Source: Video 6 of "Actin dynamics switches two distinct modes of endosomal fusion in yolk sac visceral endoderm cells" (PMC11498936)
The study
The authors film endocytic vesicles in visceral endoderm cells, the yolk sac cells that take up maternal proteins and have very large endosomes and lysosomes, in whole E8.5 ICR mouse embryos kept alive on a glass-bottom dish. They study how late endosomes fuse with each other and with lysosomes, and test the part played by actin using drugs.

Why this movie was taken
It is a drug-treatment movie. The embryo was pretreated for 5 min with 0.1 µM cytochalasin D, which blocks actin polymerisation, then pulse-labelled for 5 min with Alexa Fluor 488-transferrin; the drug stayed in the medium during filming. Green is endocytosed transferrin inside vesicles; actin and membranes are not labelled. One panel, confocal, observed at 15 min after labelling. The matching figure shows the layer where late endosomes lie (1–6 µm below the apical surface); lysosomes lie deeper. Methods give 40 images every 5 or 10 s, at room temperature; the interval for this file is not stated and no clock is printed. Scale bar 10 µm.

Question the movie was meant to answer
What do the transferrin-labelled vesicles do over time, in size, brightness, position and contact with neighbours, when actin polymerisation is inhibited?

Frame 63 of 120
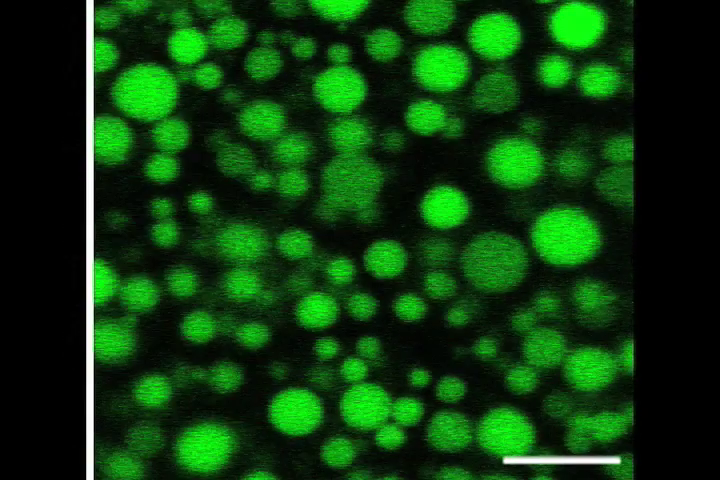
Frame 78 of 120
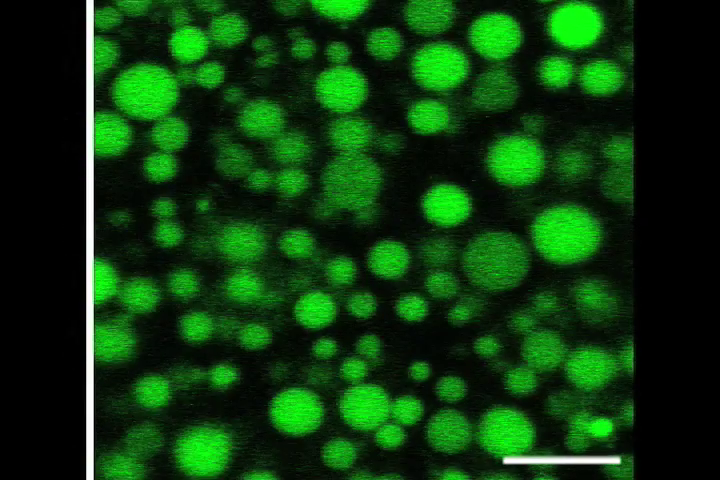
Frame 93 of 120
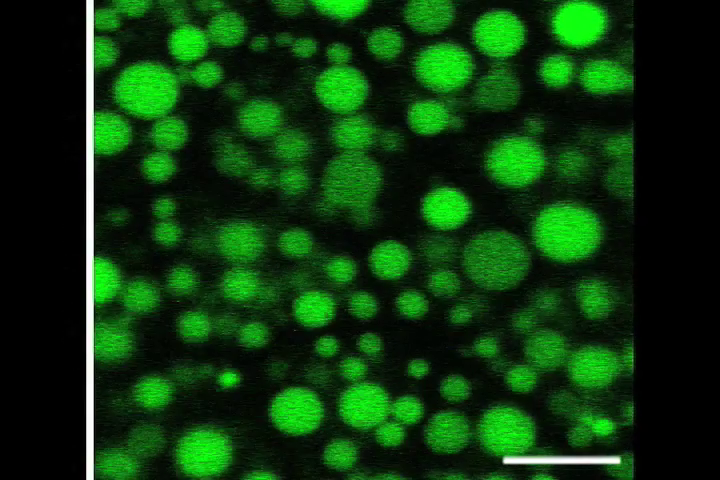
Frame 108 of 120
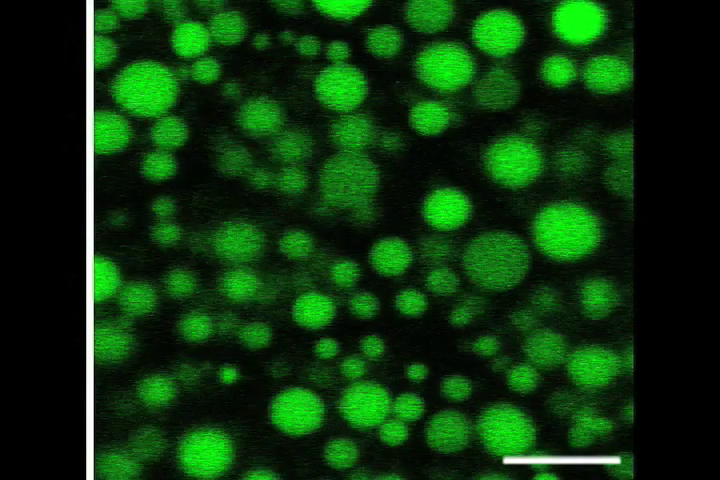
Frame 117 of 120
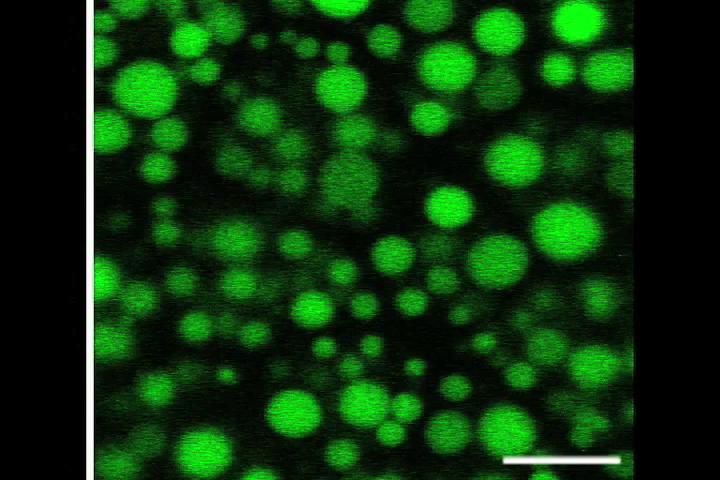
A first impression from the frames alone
A very large pale endosome starts to concentrate its cargo while staying smooth and round. Seen: after over 100 frames nearly unchanged, it is visibly smaller and brighter by frame 117 and keeps a round outline. The notes measured about 5.4 to 4.7 µm and about 30% brightening. Inference: a sphere would lose about a third of its volume, so the brightening is roughly what retained cargo predicts and points to water loss. Staying round while losing membrane area need suggests that surplus membrane is removed at the same pace or hidden in fine folds. This is the best case for separating fluid loss from cargo loss, because the sharp pale disc is less affected by blur than the small beads.

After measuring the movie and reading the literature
A pale endosome shrinks and brightens before emptying
In the last three images of the movie one large pale endosome loses about 30% of its apparent volume and brightens by about 36% while staying round, which looks like the opening of the slow endosome-to-lysosome fusion the source paper already describes, although the movie ends before the outcome is seen.

What cannot be tested comes first: there is no lysosome label, z-stack or second tracer, and the movie stops before the outcome. The cause is inferred.

The observation is real, in one endosome. Its diameter stays at 5.36-5.52 µm for 37 of 40 true images, then goes 5.32, 5.10, 4.80 µm, while brightness above background rises 2, 18 and 36%. It stays circular and unsaturated. Ten of ten control discs in the same images do not brighten, which excludes laser, display and gross focus changes.

If it is a sphere, volume falls to 0.70 and volume times concentration ends at 0.96. Plausible display exponents move that to 0.89-1.08. So the reader's claim that fluid leaves while cargo stays is supported to about 10%.

The reader took this as water loss on its own. It more likely is the opening of an event the paper names. Twelve comparison endosomes in three movies, mostly chosen by eye, also shrink and brighten. Of nine sampled at volume 0.80-0.91, eight keep 0.94-1.00 of their cargo, and one 0.87. Eleven of twelve then fall below 0.4 of their volume. The paper shows the same order in a two-colour recording, with lysosomal dextran entering, and presents Video 6 as heterotypic fusion.

Some evidence goes the other way. At volume 0.70 the pale disc holds 0.96 of its cargo, whereas five of five unsaturated comparison endosomes near that volume hold about 0.69-0.88. It may be better resolved because it is large, or it may be shrinking without a lysosome. Cytochalasin D also makes heterotypic fusion rarer. Some comparison endosomes end as lasting dots. And of 15 discs flagged by an area scan in the other movies, 11 did not clearly brighten, mostly because they did not truly shrink.

I therefore put early heterotypic fusion at about 80% and independent osmotic shrinkage, as in macropinosomes, at about 15%. Staying round needs no hidden folds, since membrane can pass through a fusion neck, but this was not seen.

The paper reports the brightening; in the passages read it neither explains it nor gives a cargo budget. A near-constant budget over the first 10-20% of volume is the only possible addition. A strict sieving pore is doubtful, because dextran entry starts at about the same time in the paper's example. A z-stack with a labelled lysosome and two tracer sizes would decide: lysosomal dextran entering during the shrinkage favours fusion; none entering favours ion-driven water loss.

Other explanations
1. Autonomous osmotic shrinkage by ion channels, no lysosome contact: about 15%. For: V x C held to V/V0 0.70, better than the 5 unsaturated comparison endosomes; macropinosomes do this (PMC9203271). Against: about 30% lost within about 30 s after about 370 s of constancy, versus 80% in 10 min in macropinosomes; the same onset leads to emptying in 11 of 12 comparison endosomes. No channel test possible.
2. Focus or z drift: under 2%. 10 of 10 neighbours stay unbrightened; leaving the equator would not brighten the core 36%.
3. Fusion with a bright vesicle: under 2%. Volume falls, V x C does not rise, no partner lost.
4. pH, dequenching or laser change: under 2%. Neighbours do not brighten; the size changes.
5. Lateral squeeze with axial elongation: cannot be excluded as a contribution to the diameter loss without z, but would not by itself raise concentration.

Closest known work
Nearest: PMC11498936 (source, opened). Same: brightening, shrinking, then emptying, with two-colour proof of mixing. Left over: an approximate cargo budget for the first step, from single planes.
PMC9203271 (opened): macropinosomes shrink to about 20% volume in 10 min with about 50% brighter dextran, needing Na+, Cl- and ASOR; slower, different organelle, no lysosome step.
PMC9630563 (opened): review of that mechanism and of crenation and tubulation.
PMC9359993 (opened): fluorescence changes in kiss-and-run; no volume.
PMC10629499 (opened): same cells, no single-vesicle shrinkage in passages read.
PMC8186482 (abstract only): pores between late endocytic organelles.
Roberts 1999 and Kawamura 2012: cited by the source, not opened.

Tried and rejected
Drift, focus, bleaching, saturation, repeated frames and merger: tested with ten controls. Display exponent and background offset: tested.
Measurements against my reading: the area scan of Videos 2, 3 and 7 flagged 15 discs; refitted in a check, only 4 brighten clearly (v2 157, v7 158,295, v7 410,286, v7 291,402). The other 11 stay at C 1.05 or less; most have small or unsustained size changes and dim slightly, two (v7 154,21 and 109,35) are partly or mostly saturated and 109,35 does shrink to V 0.48, so brightening cannot be judged. Shrinkage flagged by threshold is thus not always shrinkage with brightening.
The comparison endosomes were mostly picked by eye because they brighten, so '12 of 12 brighten' is not a frequency. Late points in Videos 2 and 7 saturate at 255 and overstate cargo loss; endosomes under about 2 µm, including s195, are blur-limited. v7 574,126, unresolved in a check, was resolved in a check (V x C about 0.96, 0.94, 0.88, 0.76, computed from its listed D and C). A check returned nothing and was rerun.

